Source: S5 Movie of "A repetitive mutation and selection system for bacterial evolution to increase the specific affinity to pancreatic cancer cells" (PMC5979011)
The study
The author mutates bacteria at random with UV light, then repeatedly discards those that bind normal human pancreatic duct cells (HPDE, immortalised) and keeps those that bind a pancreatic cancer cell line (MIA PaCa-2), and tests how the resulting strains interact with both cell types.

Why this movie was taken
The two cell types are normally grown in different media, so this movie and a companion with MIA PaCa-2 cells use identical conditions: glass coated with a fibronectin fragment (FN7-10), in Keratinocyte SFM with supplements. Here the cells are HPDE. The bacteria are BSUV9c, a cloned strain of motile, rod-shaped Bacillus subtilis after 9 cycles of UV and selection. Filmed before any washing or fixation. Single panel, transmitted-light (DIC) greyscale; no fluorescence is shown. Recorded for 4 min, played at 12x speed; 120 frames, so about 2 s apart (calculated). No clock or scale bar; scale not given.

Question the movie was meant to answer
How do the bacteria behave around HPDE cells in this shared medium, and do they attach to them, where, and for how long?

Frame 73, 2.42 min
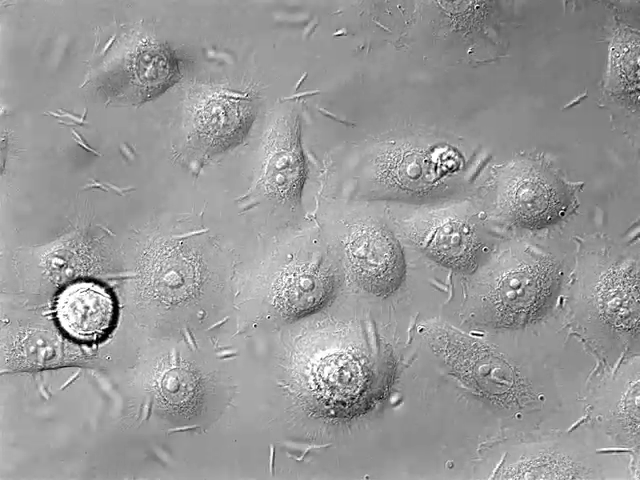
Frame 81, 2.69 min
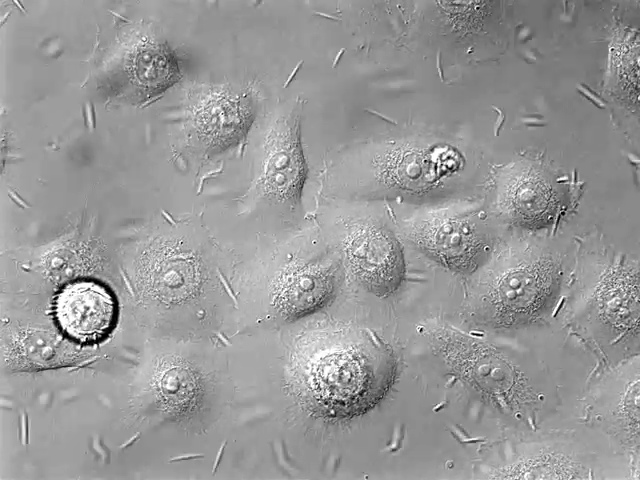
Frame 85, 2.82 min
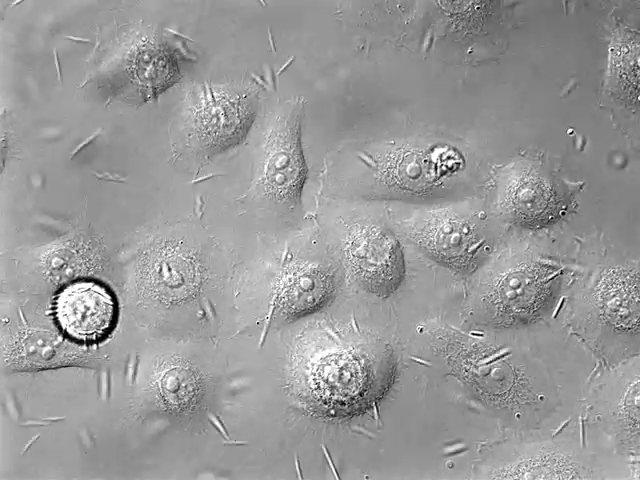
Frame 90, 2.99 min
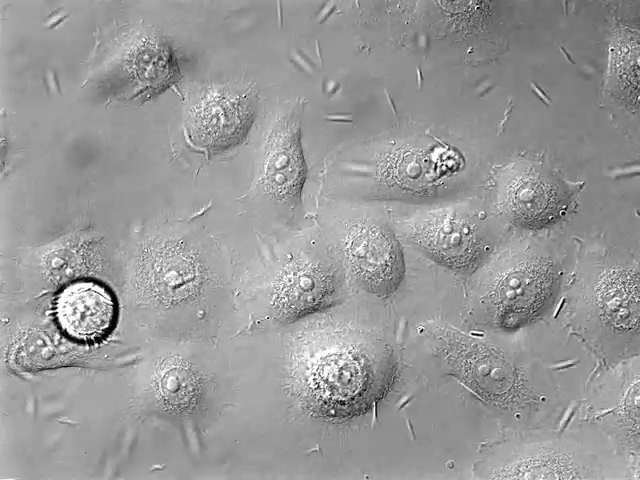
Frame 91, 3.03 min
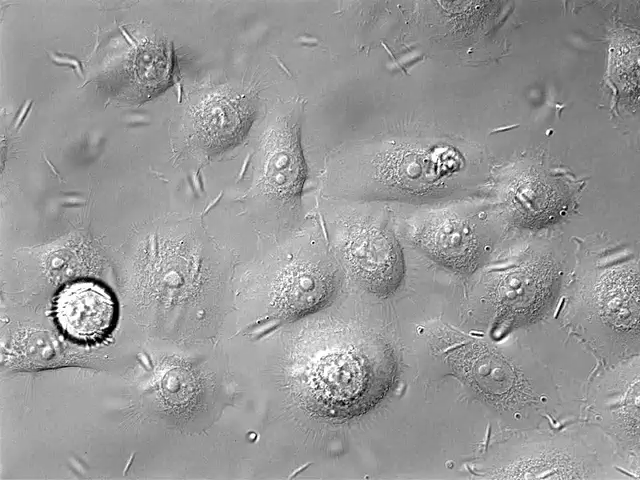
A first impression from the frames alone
The round cell's lower rim gains a row of short projections, then thins and refills. The lower rim carries one projection at 2.15 min, several at 2.49 to 2.62 and many short ones by about 3.03 min. It then carries fewer near 3.26 min and more again at 3.53 to 3.76 min. Spread cells never build up rods like this. Polar capture of bacteria on an exposed curved surface fits the turnover; stable retraction fibres do not fit it well. It is the nearest thing to real accumulation in the movie. Whether the cause is geometry, mitotic or dying surface chemistry, or mutual crowding of rods is unknown.

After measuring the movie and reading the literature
Swimming bacteria dock tip-first around one rounded cell
At the lower edge of a single ball-shaped normal cell, swimming bacteria arrive, hold on by one tip for seconds to minutes and leave again, which is exchange rather than steady build-up and resembles what another swimming bacterium is known to do at rounded cells.

The decisive test, several rounded against several flat normal cells, cannot be run here: these movies hold one fully round HPDE cell. What follows describes that cell.

The first reader saw projections along its lower rim build up, thin and refill, and suggested bacteria docked by their poles. The projections are bacteria. All four long stays I timed begin abruptly, and whole rods are caught pointing radially and then held, for instance at frames 63-65 and 102-105. Stays run from about 26 s to at least 110 s. Drift and focus do not explain them.

Steady build-up is not shown. By eye the lower rim holds three or four rods near the start, none at frame 61, three or four by frame 85, about six at frame 91 and two at the end. The dense row is mainly brief visitors. An automatic counter gives no net change at a low threshold but a rise at a high one, and it also counts background texture, so I rely on the frames.

Is the round cell special? Usually it holds more than its neighbours: side-on rods appear on one to four of about 21 other cells at five sampled times. But one spread cell held about three, matching the round cell if the long-lived left-side marks, which could be fibres, are left out. Rods standing end-on over flat cells would be missed. A rim detector applied to ten cells favoured the round cell over three others here, yet also fired on a wild-type cell with no visible exchange, so it cannot settle this.

In S6, BSUV9c sits in combs on rounded and spread MIA PaCa-2 cells. Two round cells with wild-type bacteria look clean by eye, with fewer bacteria around.

The source paper already reports leading-pole attachment and plots the dwell on HPDE cells; the passages I read do not discuss rounded HPDE cells. The nearest paper, on Salmonella, shows swimmers stopping and docking at the base of rounded cells and stopping at glass beads. Dying-cell attraction, known in Pseudomonas, remains a rival; a refractile fragment here lost its rod midway.

My reading, inferred, is capture at an overhanging base followed by pole-first holding, with surface chemistry possibly helping. It is a new case of a known kind, resting on one cell.

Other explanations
1. Changed surface of a mitotic, detaching or dying cell, or strain-specific pole stickiness, as the main cause, about 25%. For: a refractile fragment held one rod until ~f53; Pseudomonas binds dead cells (PMC5158079); wild-type round cells look clean. Against: the fragment then received only brief visitors with swimmers plentiful. No marker of cell state.
2. Host retraction fibres or blebs, about 5%. Against, lower rim: whole rods arrive and leave. For, left rim: three or four marks stay nearly the whole movie; I cannot exclude fibres there.
3. Mutual crowding or recruitment, about 7%. For: f90-92 visitors cluster. Against: independent departures. Too few events to test.
4. Focus, drift or compression, about 3%. Against: checks.

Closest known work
Nearest, opened: PMC3406100. Motile Salmonella stops and docks at the base of rounded/mitotic HeLa cells and stops beside glass beads. Same: swimming rods, rounded cell base, short stops and long stays. Left as new: only the species and strain (B. subtilis BSUV9c), the host (HPDE) and the pole-first posture at a rounded cell, n = 1.
Opened: PMC5979011, source: same pole attachment and dwell; no round-cell analysis in the passages read.
Opened: PMC5158079: P. aeruginosa on extruded apoptotic or necrotic cells; differs in species, aggregation and a death marker.
Not opened (search listing): PMC5155295, P. aeruginosa swimming with pauses near host cells; PMC7275075, curved surfaces under flow.

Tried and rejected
Whole-field search for stationary objects: 372-747 events per movie, mostly host granules; rejected. Rim plateau detector on 10 cells: finds the known long rods, but also fires on texture, 30 events on one wild-type round cell; rejected as a way to rank cells. Steady net accumulation: not supported by eye, threshold-dependent by counter. Focus and drift rejected. Retraction fibres rejected for the lower rim only. Traffic as sole cause not supported: motion energy 6.1-7.7 per bin. Attraction to any dead body not supported. Searches for bacteria preferring mitotic cells gave no paper closer than PMC3406100.

